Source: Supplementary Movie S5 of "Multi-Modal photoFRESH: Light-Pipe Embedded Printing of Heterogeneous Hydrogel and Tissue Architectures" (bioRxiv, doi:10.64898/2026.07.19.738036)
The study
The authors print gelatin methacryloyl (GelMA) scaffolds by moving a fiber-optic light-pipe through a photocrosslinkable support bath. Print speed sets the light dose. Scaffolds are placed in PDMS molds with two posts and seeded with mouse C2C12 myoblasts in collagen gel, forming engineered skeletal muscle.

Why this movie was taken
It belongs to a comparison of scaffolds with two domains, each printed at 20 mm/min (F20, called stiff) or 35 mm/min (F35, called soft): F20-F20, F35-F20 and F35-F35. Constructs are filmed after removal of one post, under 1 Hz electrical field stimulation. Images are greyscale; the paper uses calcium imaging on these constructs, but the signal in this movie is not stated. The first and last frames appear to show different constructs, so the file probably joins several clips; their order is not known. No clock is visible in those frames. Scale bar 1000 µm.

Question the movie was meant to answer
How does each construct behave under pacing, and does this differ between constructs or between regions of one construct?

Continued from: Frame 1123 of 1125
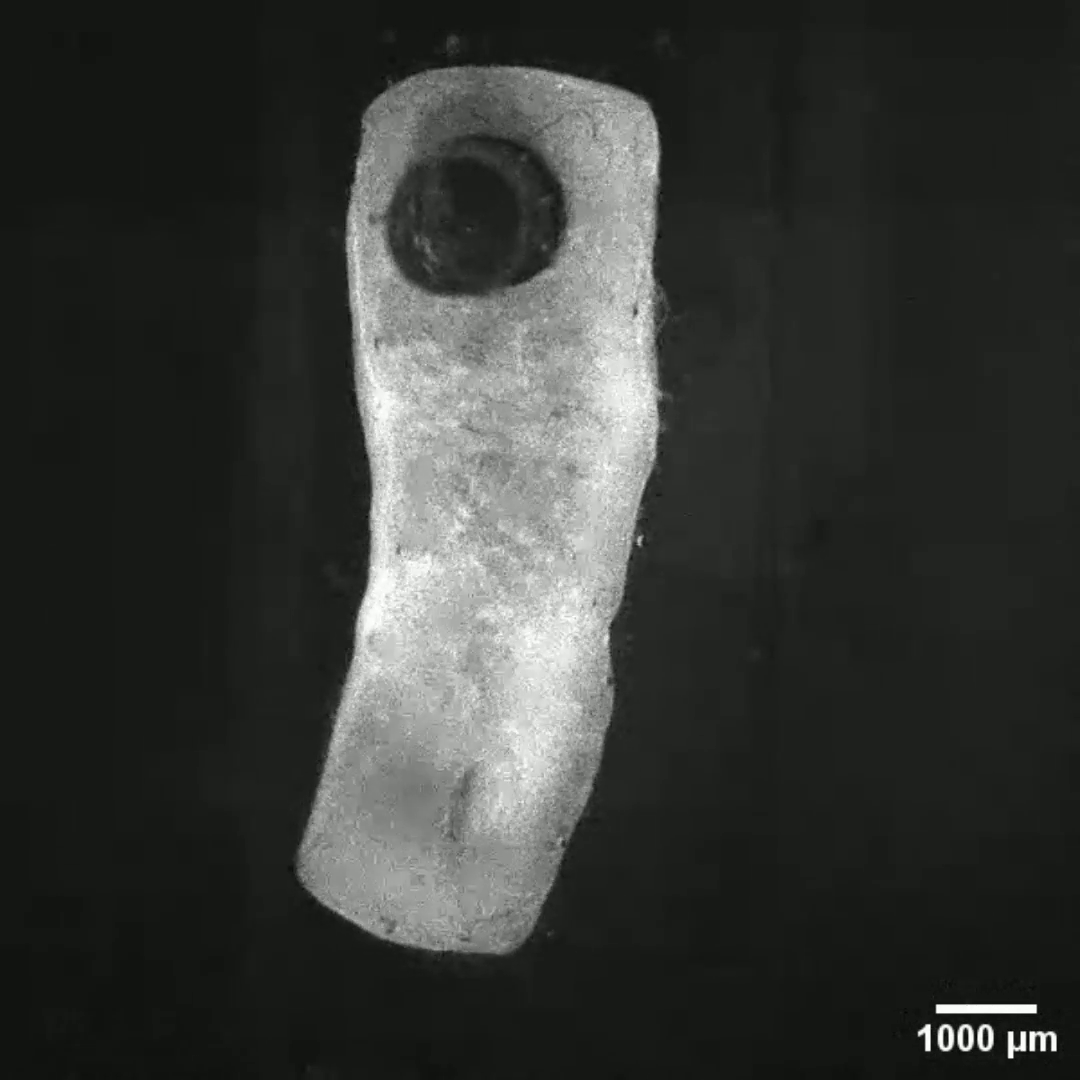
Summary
In paced engineered muscle, field pulses should depolarise C2C12 myotubes; the sarcoplasmic reticulum releases calcium, actomyosin shortens the tissue, and SERCA uptake lets it relax. Three constructs appear in sequence, and each gives one separate twitch about every 30–32 frames, with no dropped beat. That fits one-to-one capture of 1 Hz pacing at about 30 frames per second.

F20-F20 (frames 1 to about 375) brightened about 2% per beat and pulled its vacated hole about 30 µm toward the post (beats at 11, 41, 73 … 373).

F20-F35 (about 377–749) brightened about 7%, mainly as lengthwise streaks along its margins, and pulled about 58 µm (401, 433, 463, 495, 527, 557, 589, 621, 653, 683, 715, 747).

F35-F35 (751–1125) was already shorter and bent. It brightened about 6% and pulled about 84 µm (761 to 1121, every 30 frames).

In the two constructs with soft domains, signal peaked about two frames before shortening. The bath changed little and tissue around the post barely moved, so lamp or video-codec changes do not explain the beats. A calcium dye is likely but unstated. Twitch size was roughly stable, while the resting free end crept toward the post: about 10 µm in F20-F20, 15 µm in F20-F35 and 40–50 µm in F35-F35.

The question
Largely answered for these three strips. All follow pacing one-to-one, and shortening between post and vacated hole rises from about 0.4% (F20-F20) to 1.1% (F20-F35) and 1.6% (F35-F35). The movie's caption draws the same conclusion. One construct of each type cannot separate stiffness from myotube maturity, compaction or handling, and signal rise also differs.

Regions differ too. In F20-F35 the patchy lattice near the free end shortens about 1.1% and the crisp lattice beside the post about 0.35%, whereas the two F20-F20 lattices are alike (about 0.4% each). This fits a stiff crisp domain and a soft patchy one, though which label belongs to which end is inferred. In F35-F35, shortening is about 2.2% next to the post but only 0.3% toward the free end, so nominal softness does not by itself set local shortening.

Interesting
1. The margins carry the strongest signal rise beside the post: about 12–25% in F20-F35 and up to 16% in F35-F35, against roughly 3–8% in most of the core (433, 1060). Myotubes may align and mature best along tensioned edges. Moderate confidence, since dye loading and thickness also matter. Test: confirm the dye, then stain myosin heavy chain and α-actinin in margin and core.

2. In F20-F35, margins beside the crisp lattice brighten as strongly as those near the patchy one, yet the crisp lattice shortens about a third as much. That favours mechanical restraint over absent excitation there, although the core signal is somewhat lower too. Moderate confidence. Test: print the domains in the reverse order and map strain and calcium together.

3. F20-F20 has a smaller signal rise as well as smaller twitches (about 2% against 6–7%), so weaker calcium release may add to restraint. In other work C2C12 cells differentiate better in GelMA of about 1–3 kPa than in stiffer gels [PMC5383707]. Low to moderate confidence, because resting brightness and display scaling differ between clips. Test: calibrated calcium imaging, a caffeine challenge to release stored calcium, and fusion index.

4. The vacated hole is square in F20-F20, oval in F20-F35 and a slit in F35-F35, and the fully soft strip also creeps most during pacing. Soft GelMA may let cell traction compact the tissue further. Low to moderate support for the cause. Test: replicate strips with and without blebbistatin during culture, following hole shape and resting length with pacing on and off.

